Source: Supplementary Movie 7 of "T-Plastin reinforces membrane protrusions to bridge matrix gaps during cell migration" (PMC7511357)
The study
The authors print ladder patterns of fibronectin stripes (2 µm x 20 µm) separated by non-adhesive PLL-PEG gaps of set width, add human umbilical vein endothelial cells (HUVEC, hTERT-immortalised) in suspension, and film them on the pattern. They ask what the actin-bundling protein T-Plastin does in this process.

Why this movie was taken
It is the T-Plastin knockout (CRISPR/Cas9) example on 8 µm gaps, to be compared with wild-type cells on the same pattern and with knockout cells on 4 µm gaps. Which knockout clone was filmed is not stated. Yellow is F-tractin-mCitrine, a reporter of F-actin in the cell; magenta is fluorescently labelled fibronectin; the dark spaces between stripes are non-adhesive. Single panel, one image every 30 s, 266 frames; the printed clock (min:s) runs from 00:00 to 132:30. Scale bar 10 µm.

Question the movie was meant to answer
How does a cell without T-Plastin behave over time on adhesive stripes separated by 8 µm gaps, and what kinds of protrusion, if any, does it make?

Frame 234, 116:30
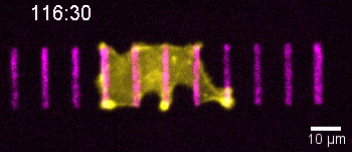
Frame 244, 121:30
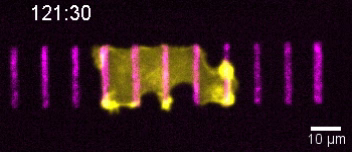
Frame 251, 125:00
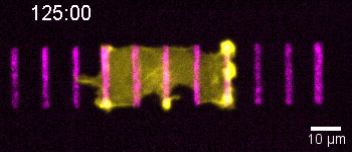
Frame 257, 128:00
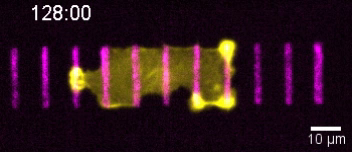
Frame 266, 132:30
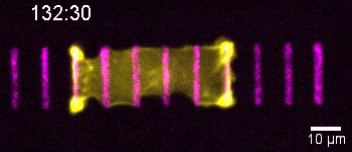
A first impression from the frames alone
The cell gives up fibronectin it already held: the end of its original stripe is bare after the F-actin cluster disperses. Seen: from 109:00 to about 126:00 a dense F-actin cluster caps this stripe end, at the tip of a narrow promontory between two notches. At 128:00, 128:30 and 132:30 the cluster is gone and the last roughly 3-4 µm of the stripe shows fibronectin with no detectable F-tractin; the free edge crosses the stripe short of its end. Meanwhile the cell is gaining its sixth stripe. The notes treat covered fibronectin as kept, but here coverage reverses without any gap being involved. Inference: the cluster may have been a local protrusive engine holding the promontory against pulling by the two curved edges, and when it switched off the edge tension peeled the adhesions. Alternatively adhesions turned over first and the cluster then collapsed.

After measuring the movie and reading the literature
Cell edge thins on fibronectin after actin fades
At two stripe ends in one filmed cell, actin over the last 3-4 µm fell to roughly a sixth of its earlier-interior level or somewhat more after a bright actin tuft dispersed, but a faint layer stayed behind and one of the two ends was soon covered again.

The test that would decide cause, a membrane and adhesion marker with ablation of the tuft or edge, cannot be run on this film, and the one that could be run came out against the proposed cause.

One T-Plastin knockout cell spans stripes 8 µm apart. The reader saw the end of its first stripe go bare after a bright actin tuft dispersed, and proposed that the tuft had held a promontory against two curved free edges.

The drop is real at this end. Tuft overhang falls from 42 to baseline over frames 251-254; signal over the stripe end falls from 233 to 34 by frame 255 and stays at 17-33, with interior about 125. The thick margin ends 3.3-4.3 µm short of the stripe end.

'Bare' is wrong. The end keeps about 18 grey levels of yellow above its own empty state, while uncovered stripes show about zero. Five of six advancing fronts lack this tail; one noisy one partly has it. The reader's own refuting condition, a thin actin-poor layer, is at least partly met. F-tractin cannot say whether it is attached membrane, fibres or debris.

Order favours the idea weakly: in this cell both of 2 dimming ends followed tuft loss, as did 22 of 26 in a wild-type cell on the same gaps. The converse fails. Of 8 scored tuft losses in this cell, none led to dimming, or about 2 of 10 adding the two known cases; 11 of 31 in that wild-type cell; 8 of 96 in a wild-type cell on 4 µm gaps, where 52 of 87 dimmings had no tuft at all. The first end had also been held for 21 minutes with little or no tuft. One notch apex stayed put at the loss; the other deepened by about 1 µm, which I first overlooked and which slightly favours edge pulling.

Nor is it permanent by nature: the neighbouring end dimmed alike and was re-covered by a new tuft at frames 253-254. For the first end only five minutes of film remain. In the two wild-type cells measured, dimming was shallower (median 2.0 and 2.3 µm) and, in the first analysis, mostly refilled. The knockout cell on 4 µm gaps showed none in 56 ends, so no other knockout cell repeats it; a further wild-type movie could not be measured.

The paper's Fig. S4f shows this cell with its tuft but stops before the loss; Fig. 3 plots protrusion-retraction cycles. I read this as the same ordinary turnover at a stripe end. That reading is inference from these few cells, one of them knockout with the event.

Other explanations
1. Tuft as engine holding the promontory, edges peeling it when it stops (the reader's), about 10%. For: 2 of 2 dim onsets in this cell follow tuft loss, and 22 of 26 in Movie 2. Against: tuft loss usually does not lead to dimming: 0 of 8 scored losses in this cell (the two known cases fall outside that scoring, so 2 of about 10), 11 of 31 in Movie 2, 8 of 96 in Movie 1; and 52 of 87 dim onsets in Movie 1 had no tuft. The s5 end was also held for 21 min with little or no tuft, with notches about as deep by frames 212-216 (left apex rows 96-98, right 85-88). In its favour, the left notch deepened slightly at the loss, row 96 to 93 (1 µm) over frames 252-258, so 'unmoved' in my first draft was too strong; the right one stayed at 85-88 and later filled to 93.
2. Adhesion turnover first, about 5-10%. Order seen in n = 1 is tuft first, at 30 s sampling; no adhesion marker.
3. Pure thinning with full coverage kept, about 10-15%: the excess reaches about 2.5-3 µm past the front, so this overlaps the best explanation.
4. Artefact: chroma compression and magenta hide weak yellow, which explains 'bare' but not the fall from 233 to about 20. Bleaching rejected (interior 141 to 125).

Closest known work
Nearest opened: PMC7511357 (source; Fig. 3 protrusion-retraction cycles, Fig. S4f the same cell). Same: local actin-rich edge advances then retracts. Left as new: only that a stripe end between two notches is a place where it happens, in one cell (2 ends), leaving a faint remnant. PMC4167701 (opened, passages): lamellipodial advance-retraction cycles and adhesion life in fibroblasts on fibronectin, with integrin imaging; no gaps or notches. PMC7357833 (opened, passages): cells on fibronectin lines minimise bridged gaps; static shapes and modelling. From search only, not opened: PMC3086868 (keratocyte adhesion and edge dynamics), PMC10482382 (concave edges and actin cables).

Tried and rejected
My first count of 22 (Movie 2) and 17 (Movie 1) events is circular for order, because the detector required a bright tuft beforehand; I re-ran without that requirement: Movie 2 26 onsets (22 after a tuft), Movie 1 87 (35 after a tuft), main 2 of 2, Movie 6 none. Movie 2 was cut at frame 400, before the cell narrows. A check scoring excludes the last 12 frames and misses the s5 and s6 tuft losses themselves. Earlier drift tracking failed. In a check the main-movie hit at frame 54 was a floating cell. Movie 2 was spot-checked by eye: shallow, about 1 µm. Movie 1 was not checked event by event. Literature searches found no closer report.

